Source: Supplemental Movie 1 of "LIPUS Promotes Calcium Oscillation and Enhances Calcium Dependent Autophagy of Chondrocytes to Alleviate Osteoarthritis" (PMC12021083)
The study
The authors work on osteoarthritis and low-intensity pulsed ultrasound (LIPUS), a non-invasive physical therapy. They image cultured chondrocytes (cartilage cells) and living zebrafish larvae to study calcium signalling with and without LIPUS.

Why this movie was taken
It is one of a pair (Movies 1 and 2) of cultured primary chondrocytes from newborn mouse knees, treated with interleukin-1β as an inflammatory model. One movie is without LIPUS and the other with it (1.5 MHz, 30 mW/cm², 20% duty cycle). From its order this is probably the one without LIPUS, but neither caption nor frames confirm this. Cells are loaded with the calcium dye Fluo-4 AM (green, brighter when cytosolic calcium rises). Single panel, widefield fluorescence microscope. The methods give one image every 0.5 s, but the file has 300 frames and the printed clock (min:sec) reads 04:57 on the last, so about 1 s per frame. No scale bar is visible in the frames seen.

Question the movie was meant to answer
Does calcium in individual chondrocytes change during the recording, and if so in which cells, when, and by how much?

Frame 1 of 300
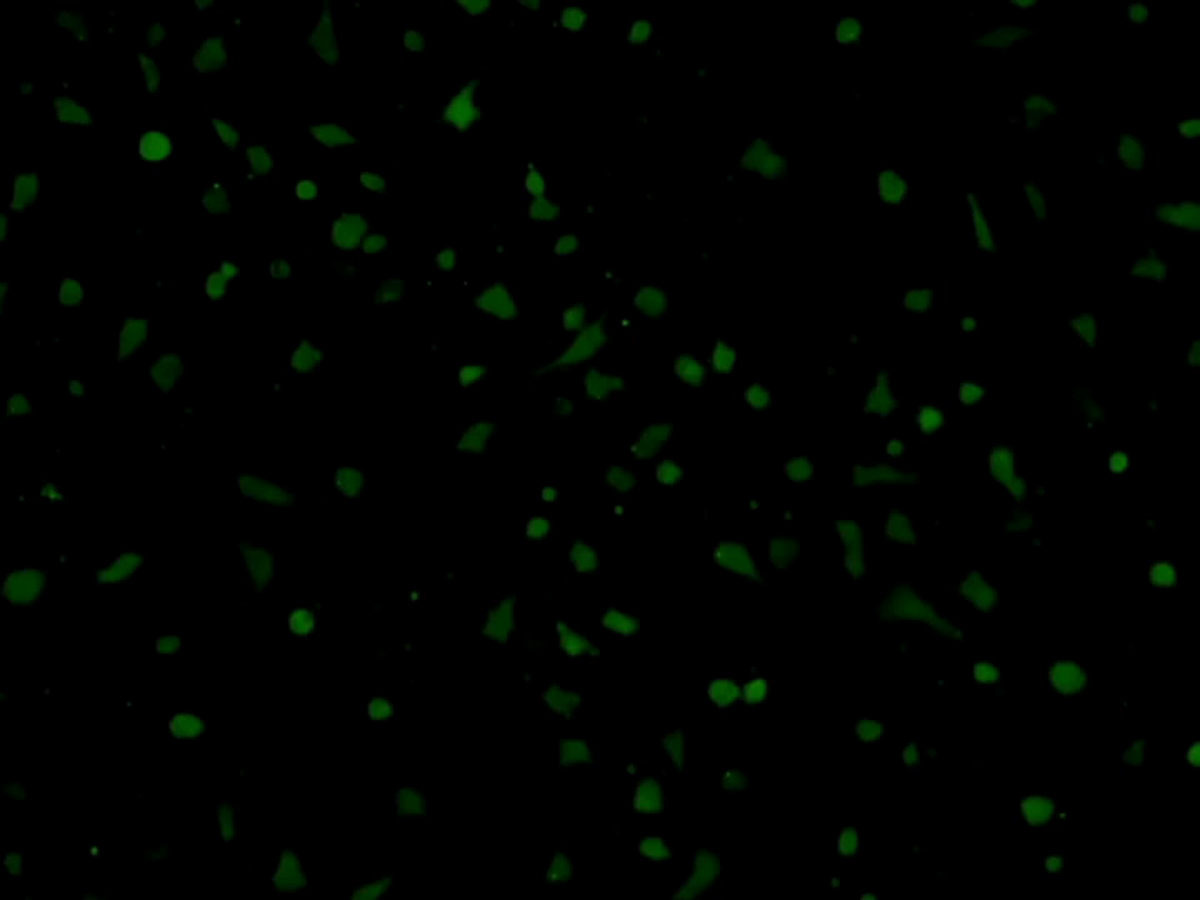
These chondrocytes, taken from newborn mouse knees and kept under the inflammatory cytokine IL-1β, appear to be near resting calcium, though one frame cannot show whether any cell is mid-transient. Nearly all carry a low to moderate Fluo-4 signal, and none stands out with the intense flare expected of a large calcium rise. Living cells cleave the AM ester and trap the dye, so the signal marks loaded cells as well as calcium. Rounded cells look brighter than flat polygonal or spindle-shaped ones, probably because widefield light sums through their thicker bodies; Fluo-4 is not ratiometric, so each cell must be compared with itself.

In chondrocytes generally, pumps hold cytosolic calcium near 100 nM. It rises when channels such as TRPV4 or Piezo1 open, or when IP3 receptors release the ER store, and SERCA and plasma-membrane pumps then restore it. Such signals help couple load to matrix production, whereas IL-1β pushes cells toward matrix breakdown and, in other work, alters their calcium handling.

Most cells here lie apart, with a few touching pairs, so gap-junction spread should be limited, although secreted ATP could still link neighbours. The recording tests whether individual cells fire; whether ultrasound is on is not shown.

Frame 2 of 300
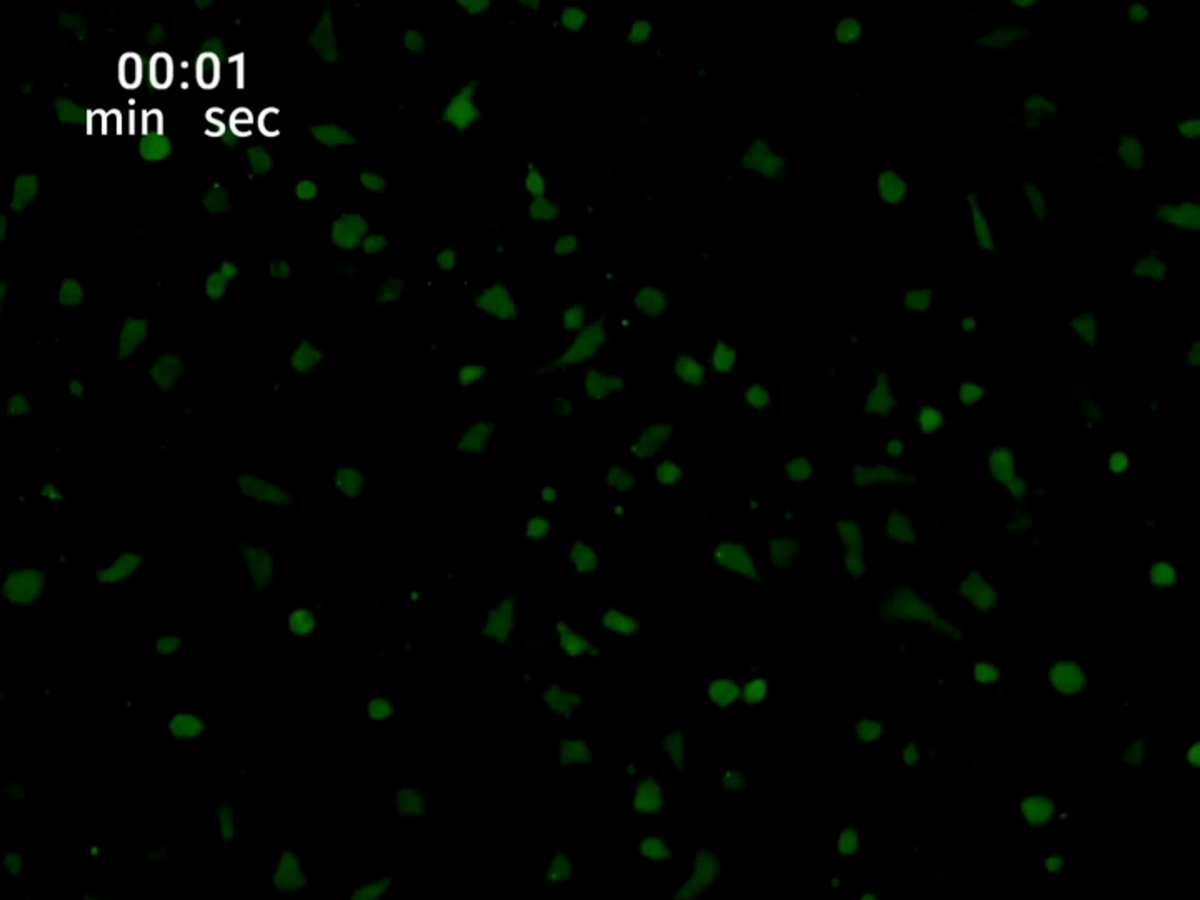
The chondrocytes hold their cytosolic calcium steady over this first second: each cell that can be followed keeps about the same Fluo-4 signal, and no cell flares or fades beyond frame-to-frame flicker. Touching pairs are as quiet as isolated cells, so there is no sign yet of a signal passing between neighbours.

Calcium entry through an opened channel or release from the ER can brighten Fluo-4 within about a second, while clearance by SERCA and plasma-membrane pumps usually takes several seconds to tens of seconds. One second could therefore catch a sharp onset but would easily miss a slow rise or decay. The steady signal fits leak and pumping in balance, but says little about how often these IL-1β-treated cells fire. The printed clock now covers a few cells, which cannot be judged.

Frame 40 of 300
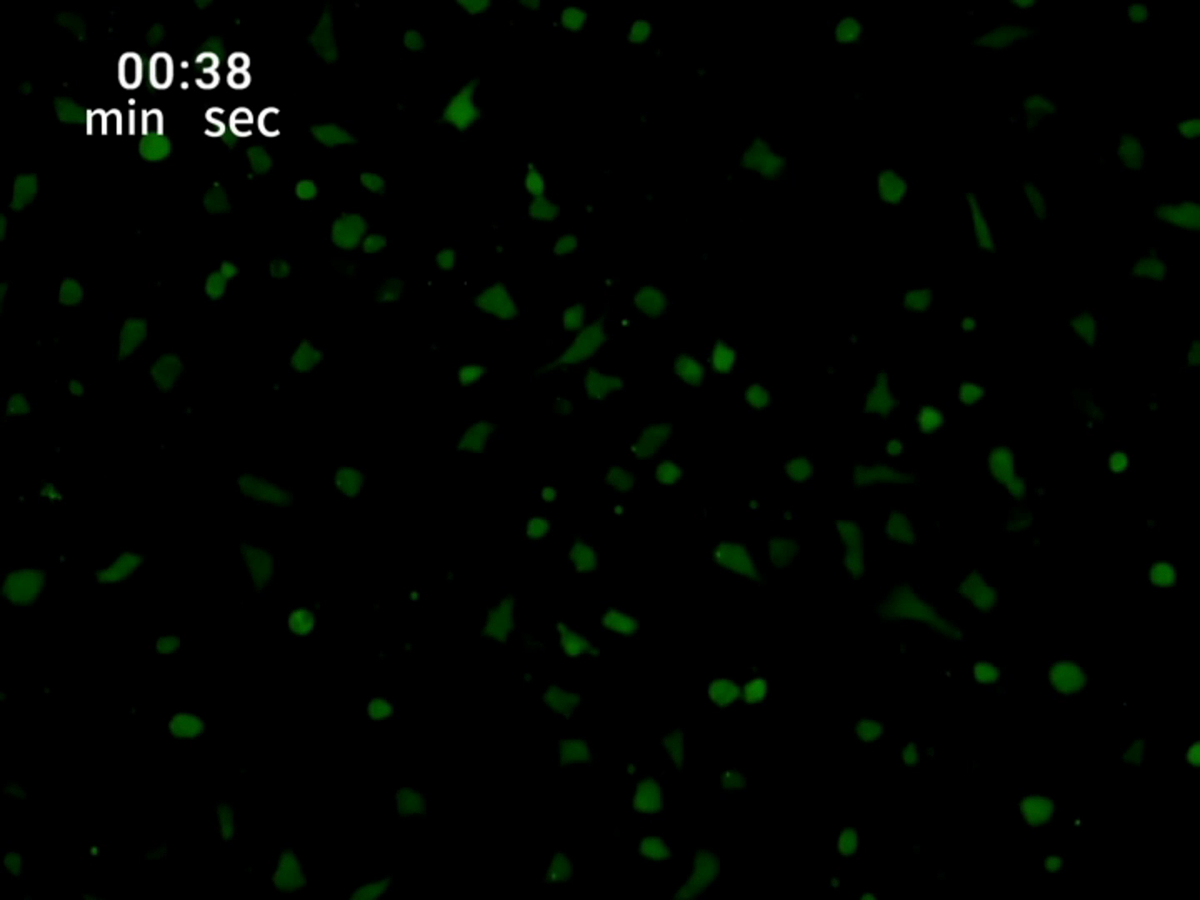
A few chondrocytes now fire calcium transients while almost all the others stay at rest. One small round cell near the clock, touching no neighbour, takes off at about 00:10, more than doubles its Fluo-4 signal by 00:14, is half recovered by about 00:21 and settles near 15% above its start. A second, oval cell several cell widths away starts within the same second, rises about 80% by 00:12 and has lost half of that by 00:16. It brightens first at one end, so calcium probably starts at one site inside the cell. The upper cell of a nearby touching pair follows more slowly, rising about 40% by 00:21, but its partner stays flat.

Fast rises with slower falls fit calcium entry or IP3-driven ER release, followed by clearance by SERCA and plasma-membrane pumps; the dye cannot tell the sources apart. The three onsets lie within a few seconds of each other, so a shared diffusible cue such as ATP is possible, but cells between them stay quiet and the touching partner does not respond, which argues against a spreading wave. By 00:38 these three are at or close to baseline, with no sign of calcium overload. A rounded cell in the middle of the culture has meanwhile begun smaller rises of its own, about 20–25% near 00:28 and 00:37.

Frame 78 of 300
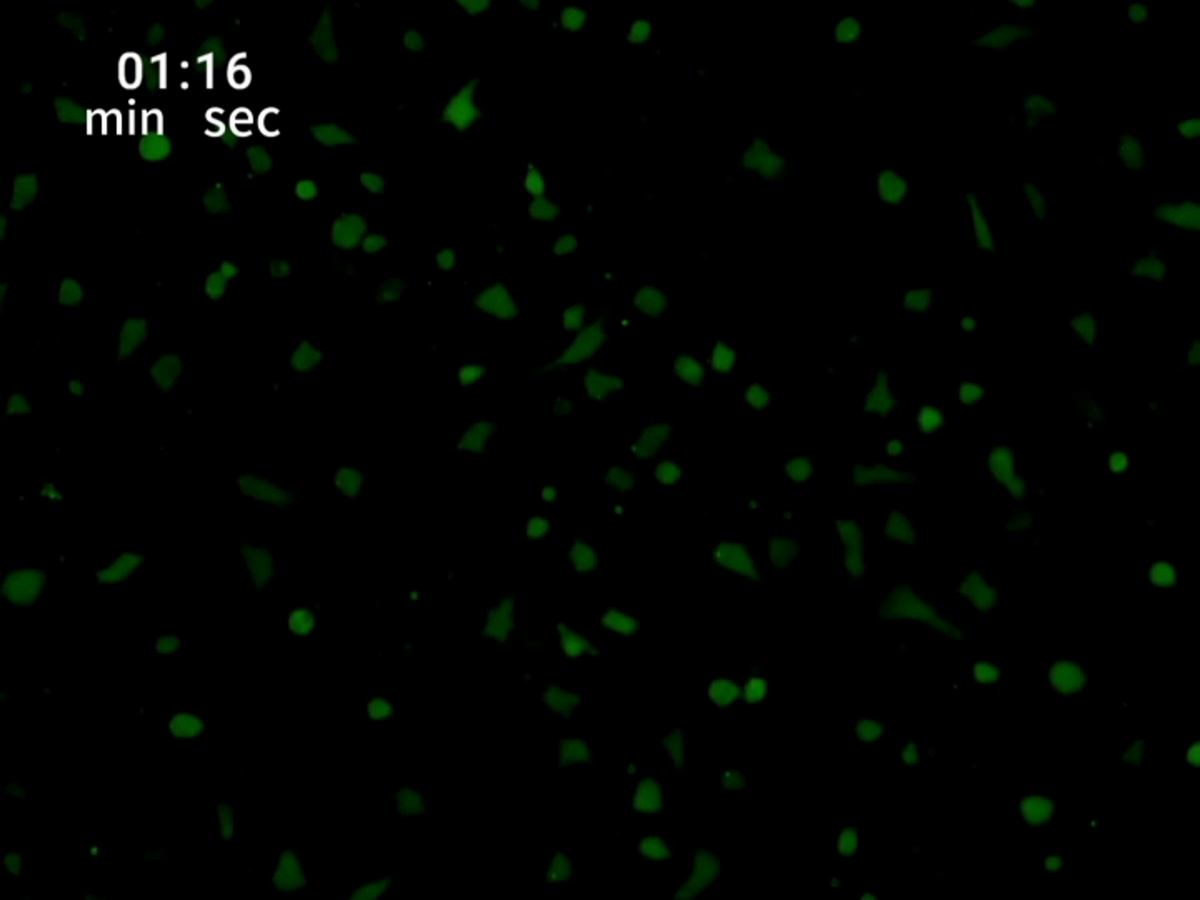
The chondrocytes that can fire now do so again, weakly, while most of the culture rests. The rounded cell in the middle of the culture gives the clearest response: its Fluo-4 signal jumps about 40% between 00:55 and 00:58, starting at one end of the cell, and is nearly back by about 01:15. Its rises at about 00:28, 00:37 and 00:58 make it an irregular repeater, although its close neighbour stays almost flat.

The early responders repeat at lower amplitude. The oval cell rises about 19% near 00:45, the first round cell about 15% near 01:09, and the upper cell of the touching pair about 23% near 01:14; its partner again does nothing. Repeats smaller than a first transient would follow if the ER store had only partly refilled or IP3 receptors were still partly desensitised, though weaker stimulation would look the same.

The repeats come at different times in different cells, so each probably runs on its own clock rather than answering one cue. This weakens the idea that a pulse of ATP set the pace, at least after the first near-simultaneous firing. Most other cells hold steady, so activity remains confined to a few cells.

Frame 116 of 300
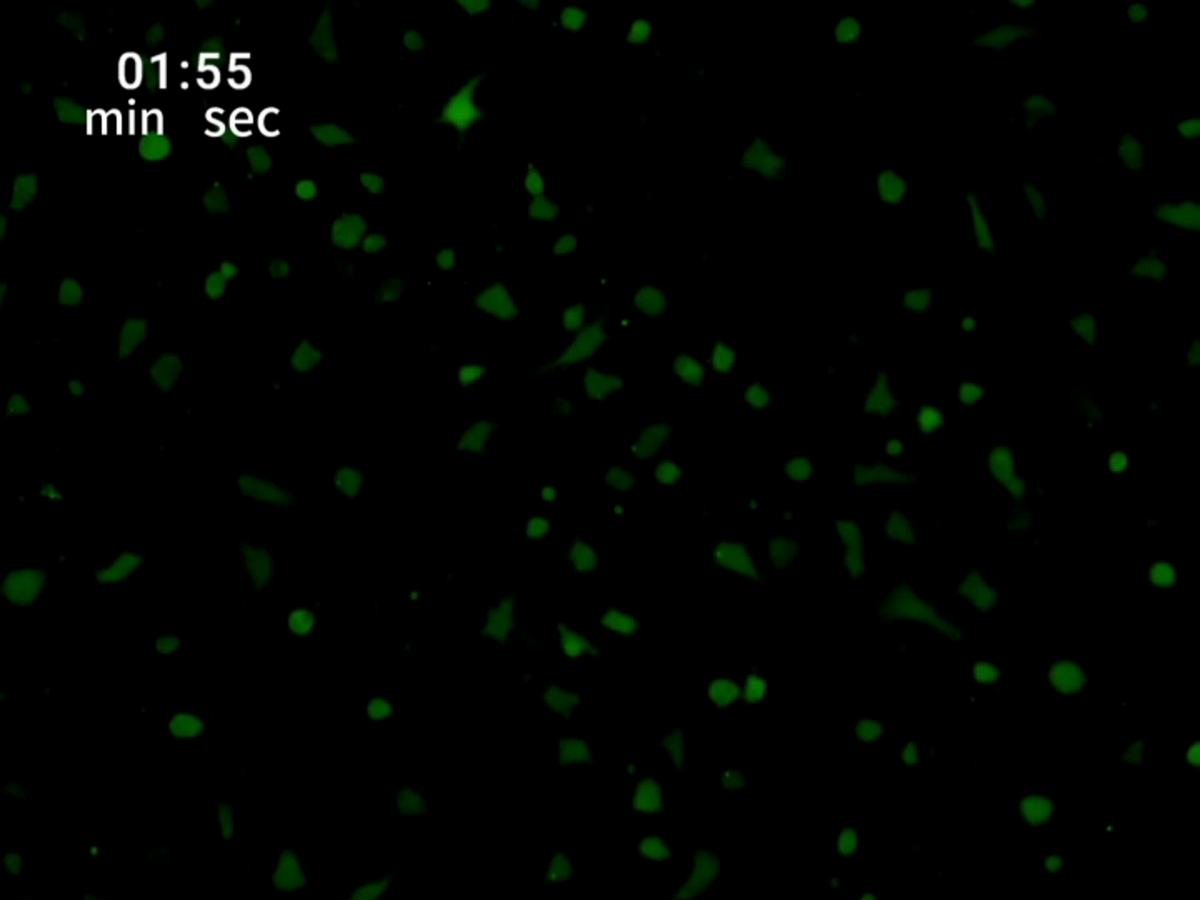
One star-shaped chondrocyte beside the clock, with no touching neighbour, is raising its cytosolic calcium in a slow, accelerating ramp. Its Fluo-4 signal was already creeping up before 01:16, is about 15–20% above its start by 01:35 and about 50% above it by 01:55, when its thin processes also show more clearly. The light summed over the whole cell grows too, so the change is not simply dye redistributed by spreading or contraction, and more calcium is the better explanation. The rise has not yet peaked.

The build-up takes tens of seconds, against a few seconds for the first round cell. That would fit a small sustained influx or gradual ER release increasingly outpacing the pumps, but the dye cannot tell which.

A small cell near the top of the field also moves to a higher level, in two steps near 01:16 and 01:43 that leave it about a quarter brighter, and it does not come back down. The upper cell of the touching pair finishes its second transient by about 01:30, and the middle repeater is quiet. Activity remains sparse and local, with no sign of a cue shared across the culture.

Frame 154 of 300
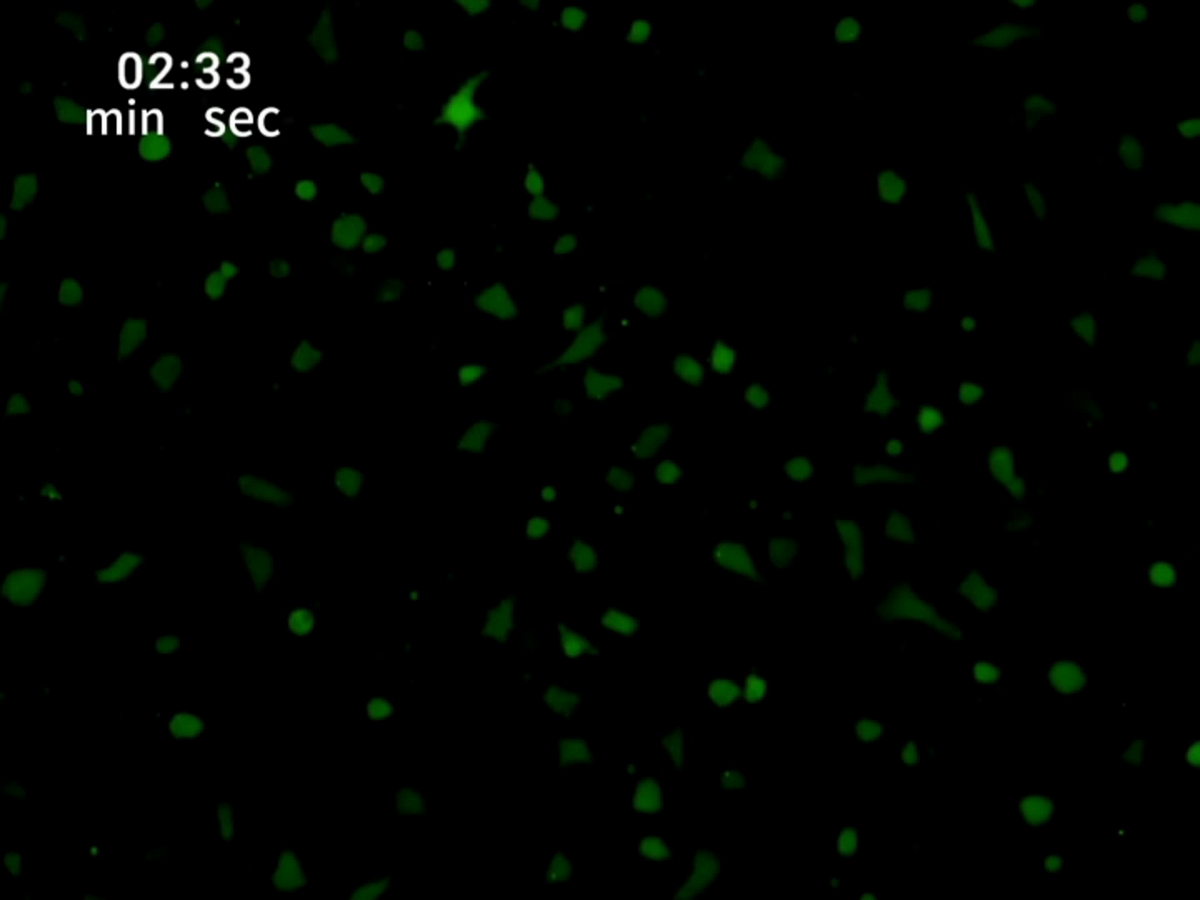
The star-shaped chondrocyte reaches the top of its calcium rise and begins to turn over. Its Fluo-4 signal keeps climbing to a broad, rounded maximum near 02:20, about 85% above its start, and is already falling slightly by 02:33. Light summed over the whole cell roughly doubles, which a change in thickness alone could not do. The upper and lower processes show more clearly as the body brightens, probably because more calcium lifts already present thin processes above detection.

A swell this slow needs entry or release to outpace the pumps for a minute or more. Sustained influx, perhaps store-operated entry through Orai channels or a channel such as TRPV4, is more likely than one ER release, which SERCA and plasma-membrane pumps would normally clear sooner. Weakened pumping could look similar on the way up.

Two cells in the middle of the culture also fire. The rounded repeater rises about 20% near 02:11 and about 40% near 02:33, and a flat lobed cell between it and a spindle-shaped cell rises about 20% near 02:24 and then decays. Their time courses differ from the star-shaped cell's, and neighbours stay near baseline, so each event looks specific to its own cell.

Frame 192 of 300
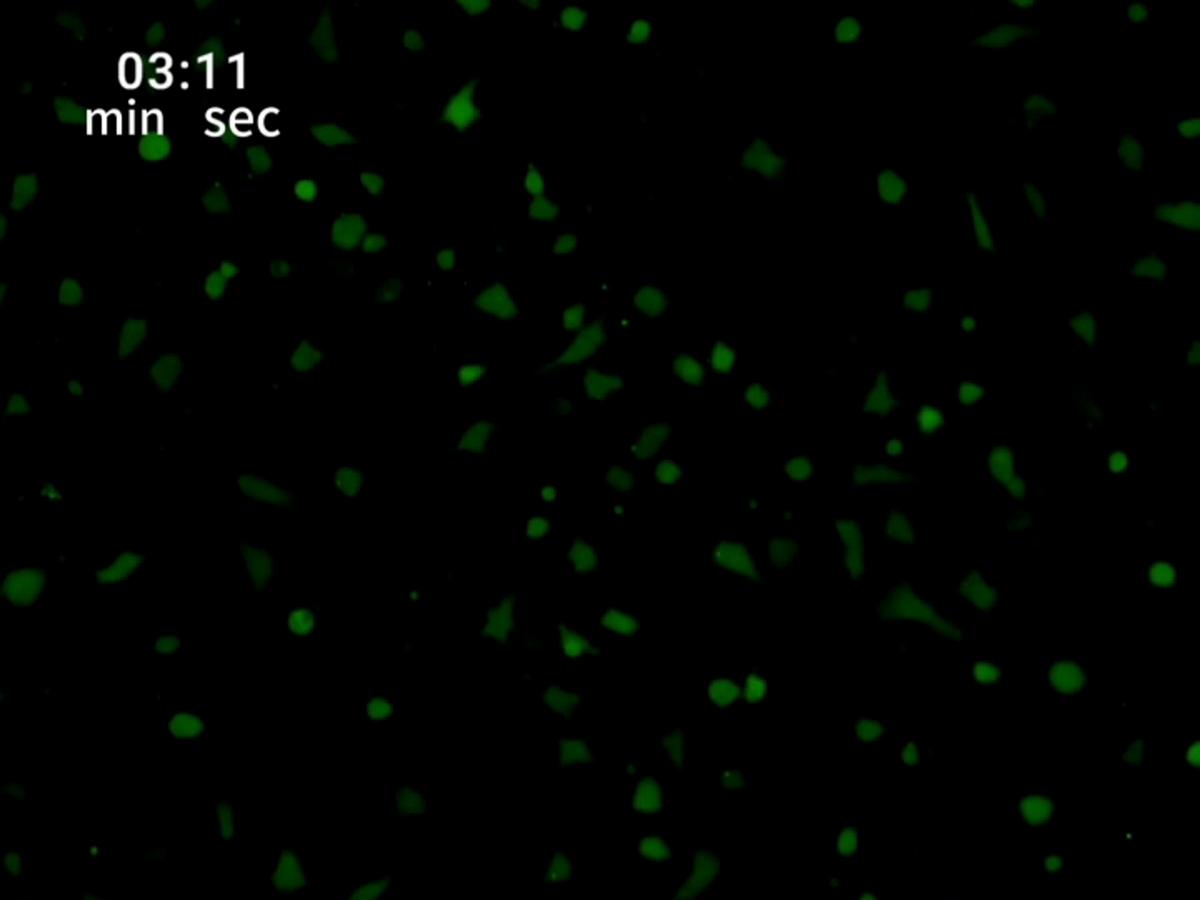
The star-shaped chondrocyte is now bringing its cytosolic calcium down, so its rise was a long transient rather than a permanent shift. Its Fluo-4 signal falls steadily through the whole interval, at about the pace at which it rose, and by 03:11 is within about 20% of its starting level. Influx has probably waned, letting SERCA and plasma-membrane pumps catch up, which weakens the idea of lasting pump failure. The lower process fades evenly along its length and stays visible out to about the same tip while it dims, so loss of calcium signal below detection explains it better than retraction.

Other cells fire independently. A small triangular cell on the far side of the culture rises about 40%, peaking near 02:47; one end leads the other by a few seconds, so calcium probably spreads from a local start inside the cell. The rounded middle cell makes another slow swell, about 40% above its resting level near 02:58. From about 03:07 the first round responder climbs again, already about 20% up by 03:11, so its second clear transient is under way.

These cells lie far apart and their events fall at different times, with no response passing to neighbours.

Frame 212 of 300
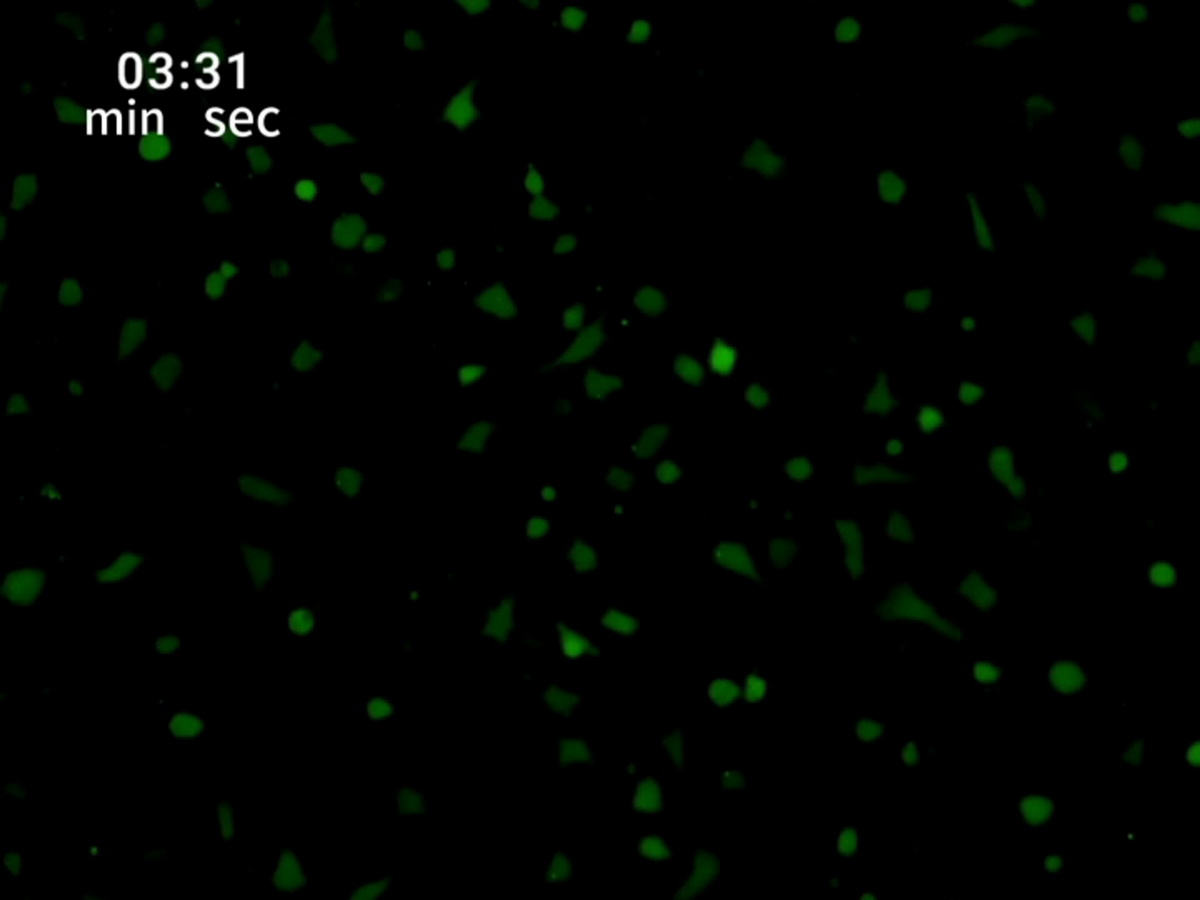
The rounded chondrocyte in the denser middle of the culture now fires its largest calcium transient. Its Fluo-4 signal leaves baseline at about 03:24 and has doubled by 03:31, when the climb is flattening. The whole body brightens with no obvious rounding, so calcium is a better explanation than thickening. Its earlier rises reached only about 20–40%, so this one probably crossed the threshold for regenerative ER release, in which calcium sensitises IP3 receptors, though channel influx could look the same. Its close neighbour, across a gap, stays at rest.

A small angular cell many cell widths away starts within about two seconds of it and is already about 30% up and still climbing at 03:31. The cells between stay quiet, so a wave travelling cell to cell is unlikely; a diffusible cue reaching only sensitive cells, or chance, remains possible.

The first round responder has made a firm second response, rising about 40% by 03:15 and holding there rather than decaying at once, unlike its brief first transient. The same cell can therefore give either a spike or a plateau. The star-shaped cell is back at its starting level, which completes its transient.

